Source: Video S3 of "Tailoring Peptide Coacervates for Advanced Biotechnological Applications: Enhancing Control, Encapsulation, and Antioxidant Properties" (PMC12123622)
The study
The authors make four versions of a four-residue peptide (Trp-His-His-Trp) that differ in their end groups and so in net charge. They study coacervates, which are dense, peptide-rich droplets that separate from a dilute solution, formed either in a salty solution or while a small drop of solution dries. There are no cells in this movie.

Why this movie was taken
It belongs to the part on how coacervates are deposited on a surface during drying. A drop of buffered peptide solution with salt (usually 2 µl on a clean glass slide) evaporates at room temperature under a microscope. The peptide is probably pep1 (free amine and carboxyl ends), as in the matching figure, but this is not stated for the movie. The image is a single yellow-green view that looks like fluorescence; whether the signal is the peptide's own or an added dye is not stated. The frames have no labels, clock or scale bar; the frame interval is unknown.

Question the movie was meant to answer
How are coacervates of different sizes arranged across the field as the drop dries, and does this change with time?

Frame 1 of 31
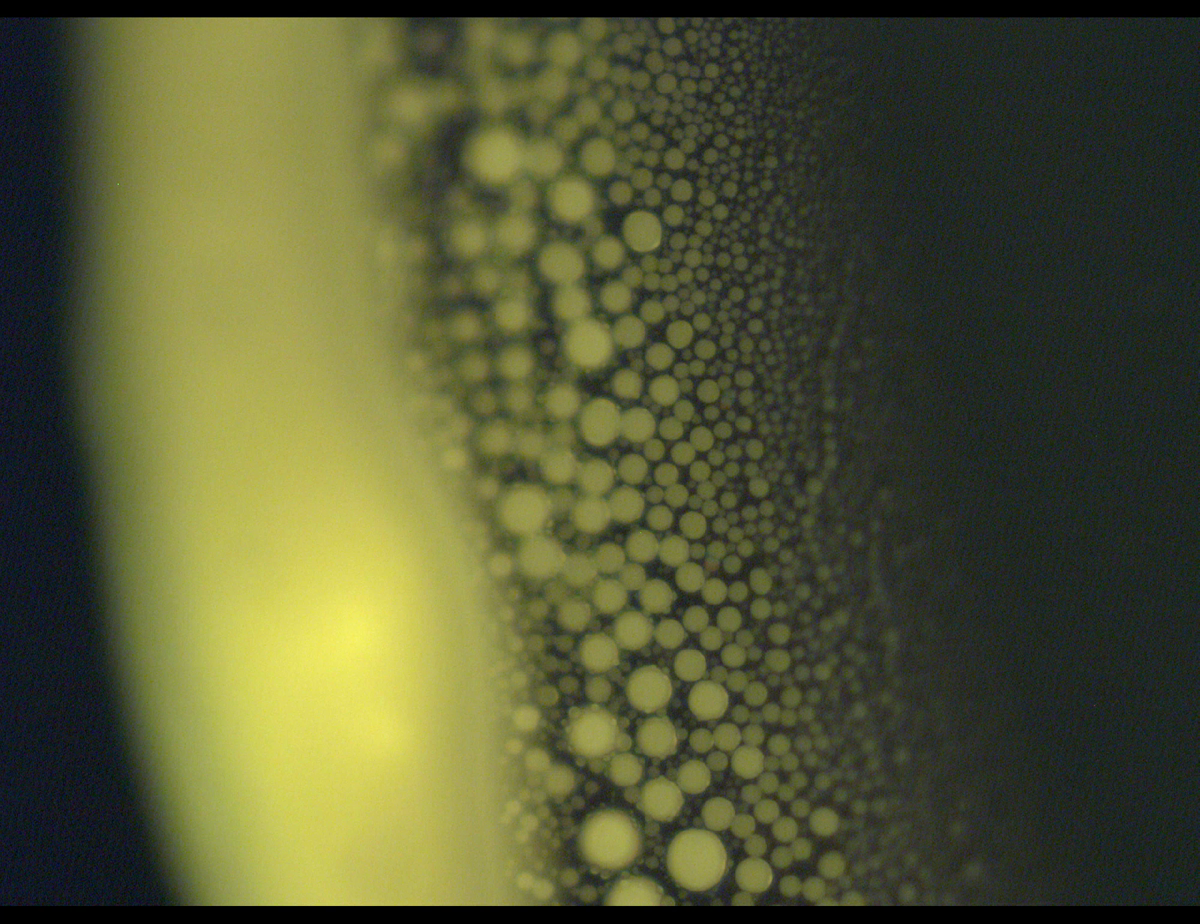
The peptide Trp-His-His-Trp has already separated into two liquids along the edge of this drying drop: dense, peptide-rich coacervates and a dilute, salty solution around them. In short tryptophan-arginine peptides, tryptophan stacking and cation-π contacts hold such droplets together (PMC11323023); in longer histidine-rich peptides, histidine must first lose its charge before aromatic clustering can take over (PMC6884462). Similar contacts probably act here, with salt screening the charge that keeps chains apart. Evaporation concentrates both peptide and salt, fastest where the liquid is thinnest, so the drop's edge should cross the phase boundary first, and outward flow should carry still more peptide there.

The frame fits that picture. A continuous, bright peptide-rich band probably lies at the contact line, with bare glass beyond it. Inward from it, coacervates are largest beside or a little way from the band, then shrink steadily to barely resolved specks before the dim interior, where no droplets can be made out. Their round outlines, even when closely packed, show that surface tension shapes them as liquids. Larger ones probably formed earlier, or grew by fusion and peptide uptake, but one frame cannot separate these. Several near the band are blurred, so they probably sit at a different height, and their sizes are less certain.

The movie will test whether this size gradient persists, moves or coarsens as water leaves.

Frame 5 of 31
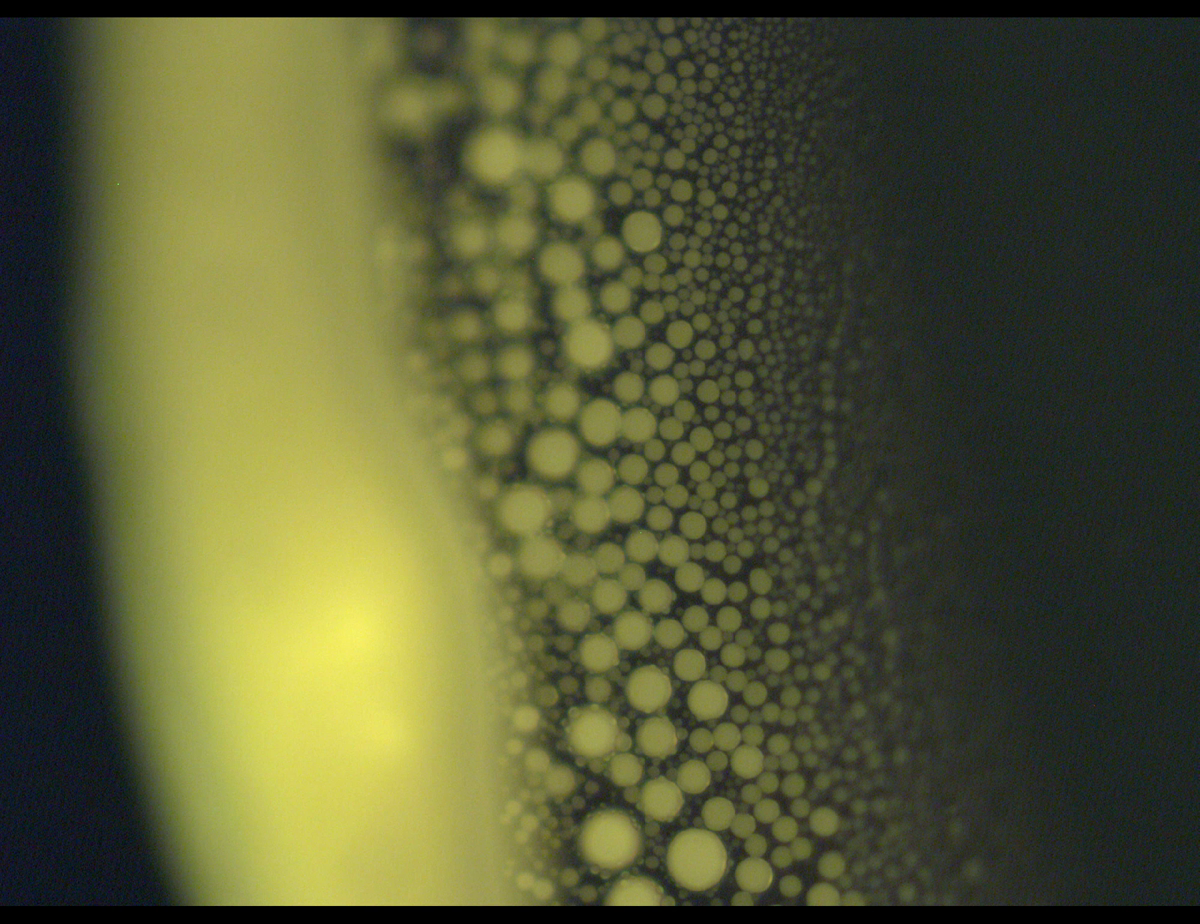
Coacervates are coarsening by fusion from the first frames, in several size classes at once. In the crowded zone of large droplets, at least two touching neighbours gave way by frame 3 to one larger, round coacervate lying between their former positions, which then held its size and place. Colour fringes there in frame 2 suggest movement during that exposure. Such quick rounding means surface tension can still overcome the viscosity of the peptide phase, so these droplets have not gelled. Smaller droplets farther inward also merged, one pair by frame 3 into a still oval droplet, and a medium droplet swallowed a tiny satellite by frame 4. The slow step is probably draining the thin film of dilute solution between neighbours: many droplets that appear to touch remain separate, though some may lie at different heights.

Two blurred neighbours near the band also merged around frame 3. A blurred droplet lying against the band vanished by frame 4, with no neighbour growing to match. The band probably absorbed it, which would make the band itself a liquid, peptide-rich phase.

Most other droplets kept their places, so there is little sign of strong flow. Peptide signal at the fine inner fringe already reaches slightly farther into the interior, by roughly a quarter of the largest droplets' diameter, as expected if evaporation pushes the phase boundary inward.

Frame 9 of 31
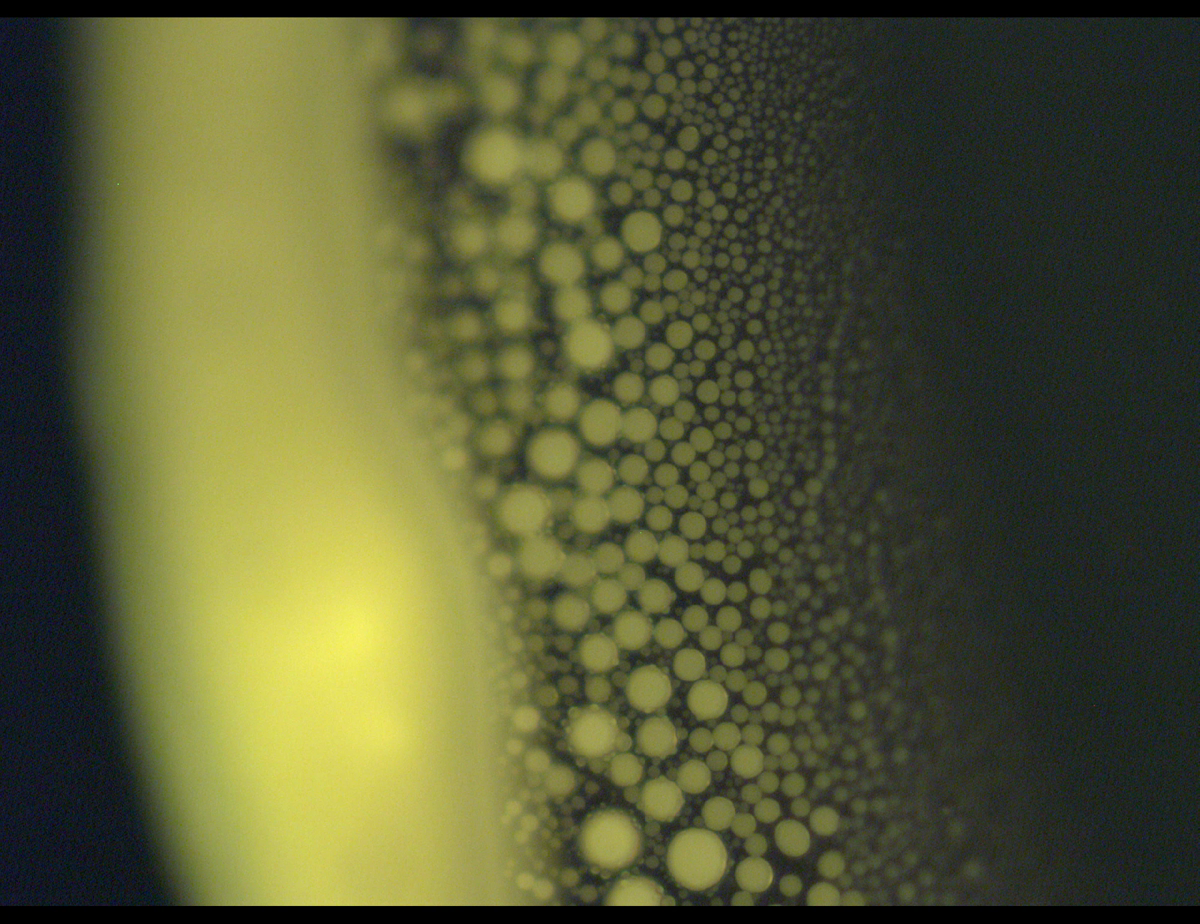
Fusion continues to enlarge coacervates both near the peptide-rich band and farther from it. In the medium-sized zone, touching neighbours were caught joining in frame 7, and one larger droplet lay between their old positions by frame 8. It stayed in place but is still oval in frame 9, about a fifth longer than wide. Joining is therefore quick, whereas the last stage of rounding is slow; contact with the glass or with neighbours may hold the shape, or the peptide phase may be more viscous than the first fusion suggested. A second fusion enlarged a droplet nearer the band around frame 8, and another formed an oval droplet among smaller ones farther along the edge.

These isolated events contrast with the many contacts that persist. The largest coacervates keep rims of tiny satellites without visibly absorbing them, perhaps because thin films of dilute solution or residual charge keep them apart, or because they lie at different heights. A blurred droplet against the band faded by frame 7 without an enlarged neighbour, so the band probably took it up.

Local mergers have not reordered the inward size gradient. The fine fringe keeps creeping inward, by about a third to a half of a large droplet's diameter since frame 1, as expected if evaporation pushes the phase boundary that way.

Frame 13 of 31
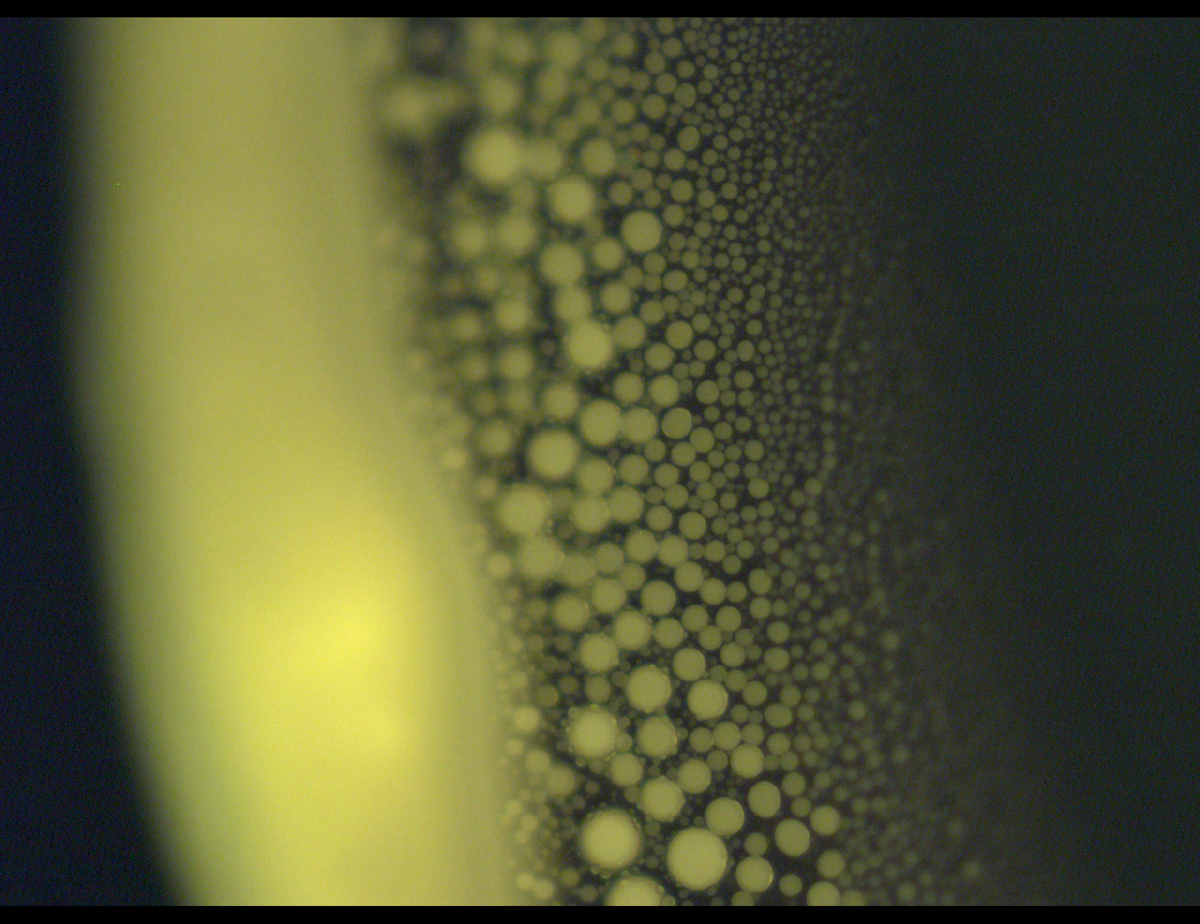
Coacervate fusion continues at the inner side of the medium-sized zone, where several separate mergers raise droplet size while the peptide-rich band stays put. Close to the largest droplets, two touching coacervates fused by frame 11. An immediately adjacent group then gave way to another larger droplet by frame 12, leaving more dilute solution exposed around both. The first merger may have helped trigger the second by jostling its neighbours or thinning the film between them, but their closeness could be chance. A third fusion, farther along the edge, also finished by frame 12, and smaller droplets farther inward merged by frame 13. Also by frame 12, a large coacervate swallowed the tiny satellites on one side, so the films protecting satellites do sometimes fail.

Joining takes about a frame, but rounding varies. The first product was round at once, whereas the third and the small one are still about 15 to 20% longer than wide in frame 13. Most contacts persisted, supporting film drainage as the slow step before fusion, with a slower relaxation after it in some droplets. These mergers redistribute peptide locally, broadening the range of sizes within each zone. Because most droplets hold their places, the overall gradient survives, while the fine fringe has advanced inward by about half a large droplet's diameter since frame 1.

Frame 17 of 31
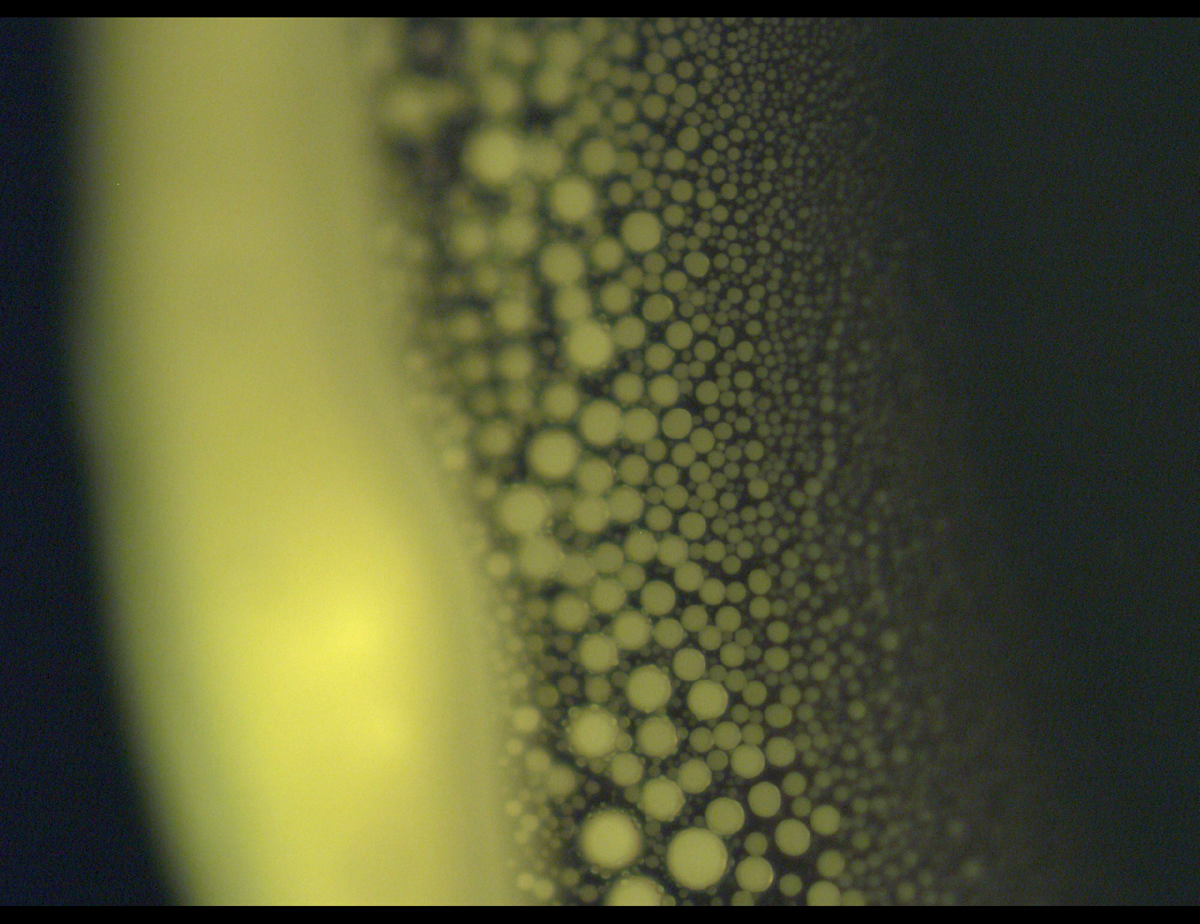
Coacervate fusion is now most active where medium droplets give way to small ones. Around frame 16, two larger droplets replaced groups of smaller neighbours only a short distance apart, each lying among its precursors' former positions, with more dilute solution exposed beside them. A third merger, in the medium zone far along the edge, was caught mid-change in frame 16. The third was almost round by frame 17, but the paired droplets are still oval, one nearly a fifth longer than wide, so the peptide phase still flows while its final relaxation is slow in places. One merger's recoil could disturb nearby films and set off another, but in so crowded a zone a close pair is also expected by chance.

A separate merger enlarged a blurred droplet nearer the band around frame 14, opening a patch of dilute solution beside it, and a small, elongated droplet farther inward may still be relaxing.

The largest coacervates and the band barely changed, so coarsening has probably slowed there while it continues inward. Peptide signal at the fine fringe extends slightly farther into the interior again, though more slowly than at first, consistent with an advancing phase boundary.

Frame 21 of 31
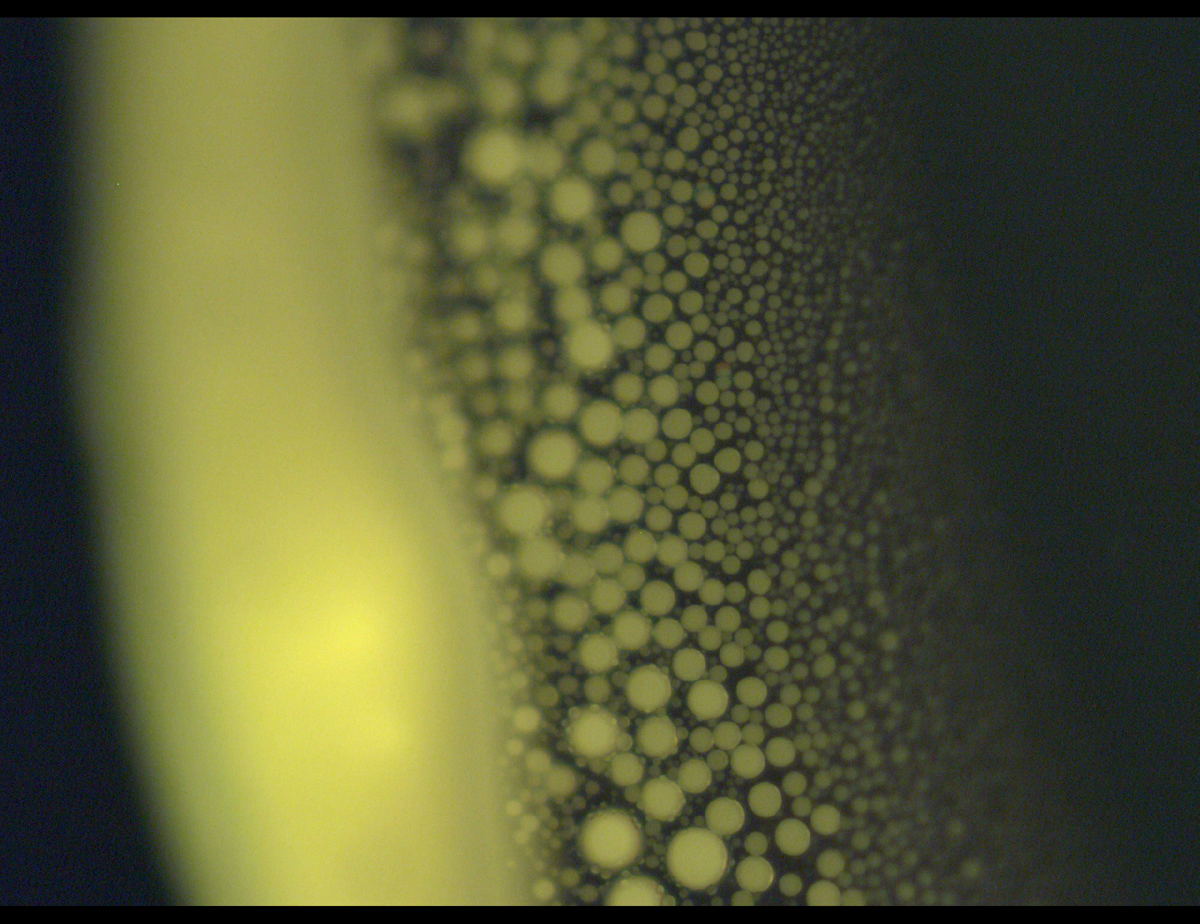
Fusion keeps coarsening the transition from medium to small coacervates, while the largest droplets and the peptide-rich band stay almost unchanged. Two separate sites were caught mid-change in frame 18, and by frame 19 each held one larger, nearly round droplet in place of smaller neighbours. A faint enlargement among the small droplets farther inward is probably another merger from the same moment.

By frame 21, a second larger droplet had formed right beside one of these. This is another close pairing, but it came about two frames after the first merger had rounded up, so direct recoil is a weaker explanation here. The first fusion may instead have shifted contacts and let a neighbouring film drain slowly, or the closeness may be chance in a crowded zone. Mergers also probably occurred in the blurred droplets against the band and among small droplets at the far end of the edge.

Rapid rounding shows that the peptide phase here is still fluid. The inward size gradient survives because each merger draws only on immediate neighbours.

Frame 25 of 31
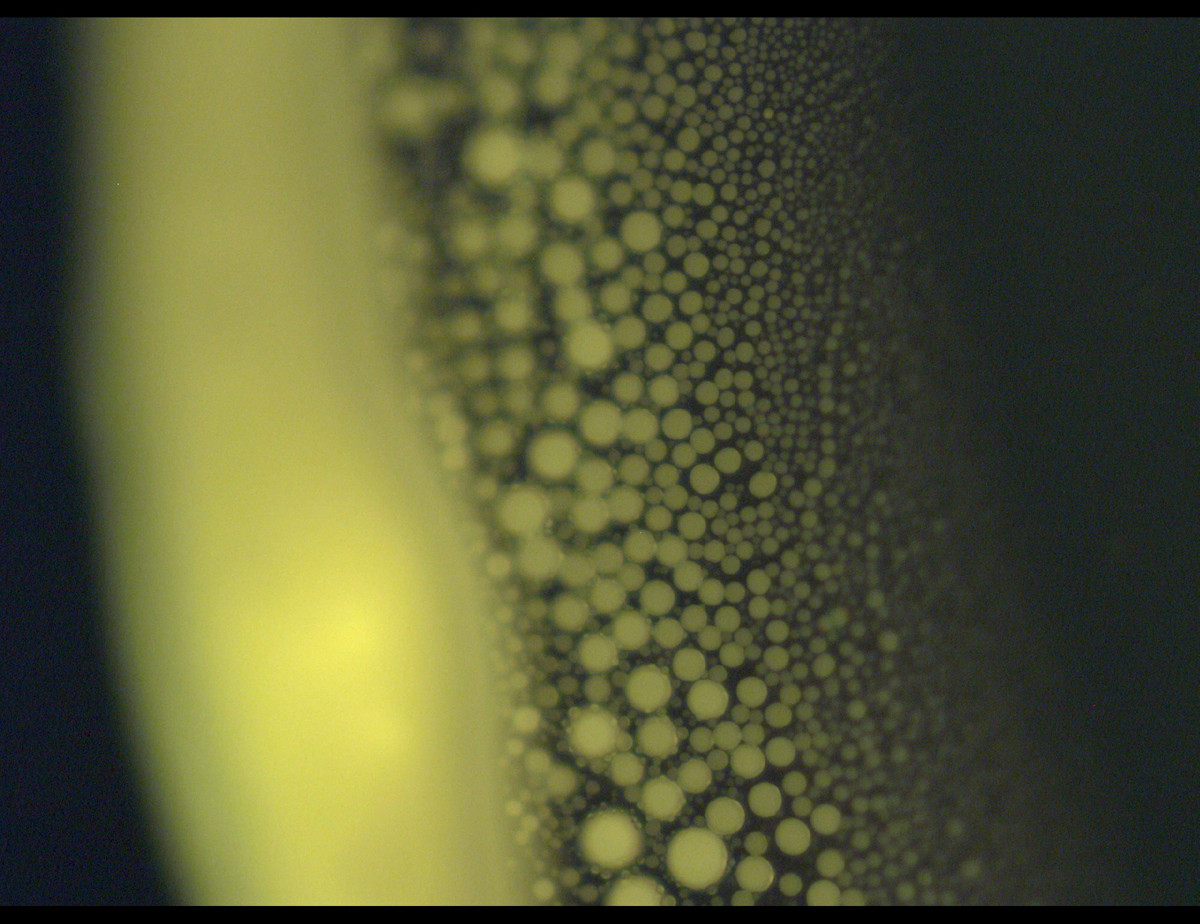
Coacervate fusion is concentrated in small size classes, at the inner side of the medium-to-small transition, while the largest droplets and the peptide-rich band hold steady. Small droplets have fused since the start, but few mergers are now seen among medium ones. One site was caught mid-change in frame 22, and by frame 23 a single larger droplet had replaced a group of small neighbours, with more dilute solution exposed beside it. It lies just inward of two already enlarged coacervates, so local loosening of the packing may favour further contacts, though chance remains possible.

This droplet is still oval by frame 25, so it joined within a frame but has hardly rounded since; contact with the glass or neighbours may hold its shape, or the peptide may be more viscous there. Colour fringes among still smaller droplets farther inward suggest another merger under way in frame 25, and other small droplets along the edge probably fused too.

The inner fringe keeps advancing slowly, and since frame 1 it has moved by nearly one large droplet's diameter. Local coarsening therefore proceeds behind a fringe that is still spreading inward, within a persistent size gradient.

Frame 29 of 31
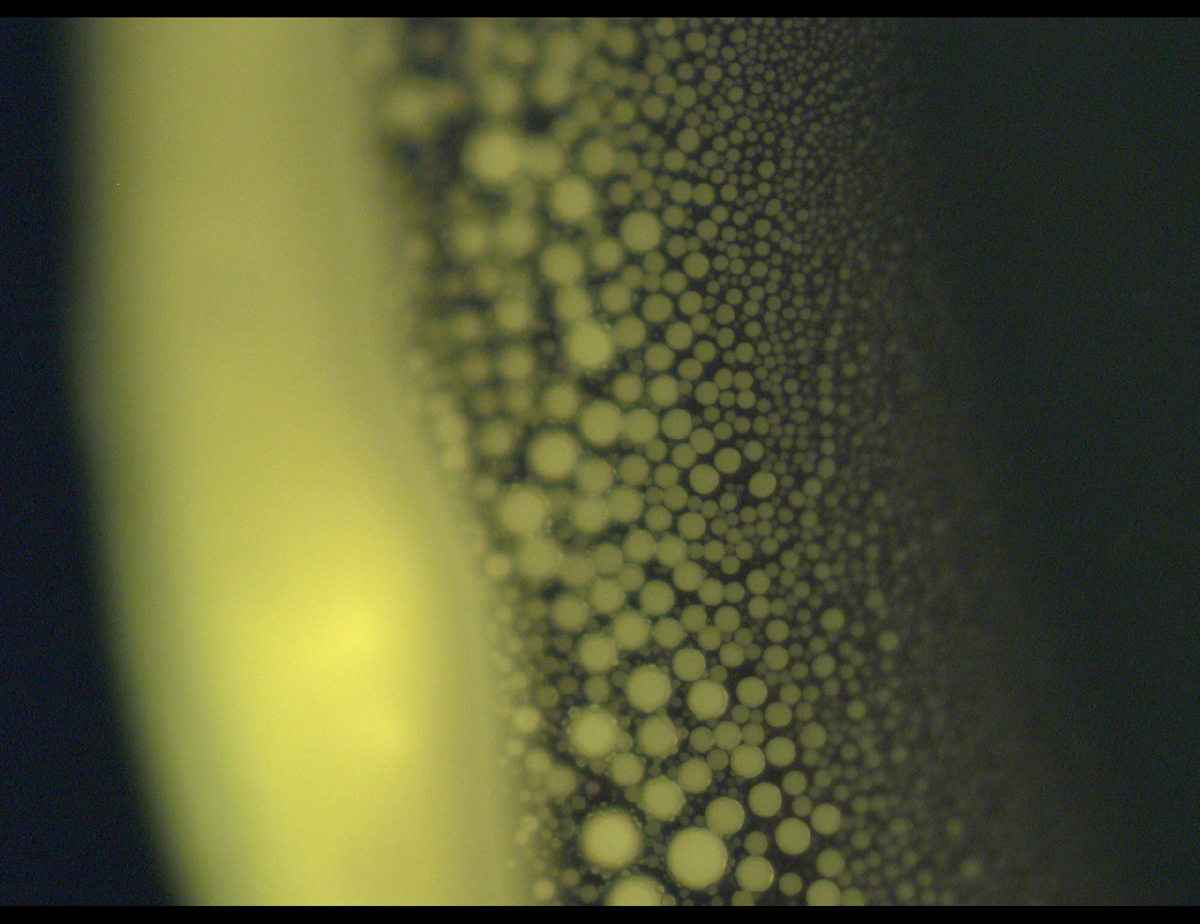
Fusion coarsens small coacervates toward the drop's interior and some medium ones, while the largest keep their sizes and places. Two larger droplets stand out among smaller neighbours on the inner side of the medium-to-small transition. One, formed by frame 26, completes the merger suspected in frame 25 and is still slightly oval; the other, formed by frame 29 farther along the edge beside medium droplets, is nearly round. Two medium droplets closer to the band also merged, mid-change in frame 27. All are replacements within a local group, which fits fusion better than uniform growth by peptide uptake.

A small droplet lying against the band disappeared by frame 28, while its neighbours kept their size. The band probably absorbed it, a second sink for coacervates besides fusion with each other. This fits a band that is liquid and peptide-rich, though a change in height could hide a droplet too.

The outer limit of the band neither advances nor retreats, so the contact line is probably pinned. In other drying drops, pinning sustains outward flow toward the edge, but no steady droplet drift shows such flow here. The fine fringe advances only slightly over this interval. Large coacervates beside the band and fine ones inward therefore persist, with fusion broadening sizes locally.

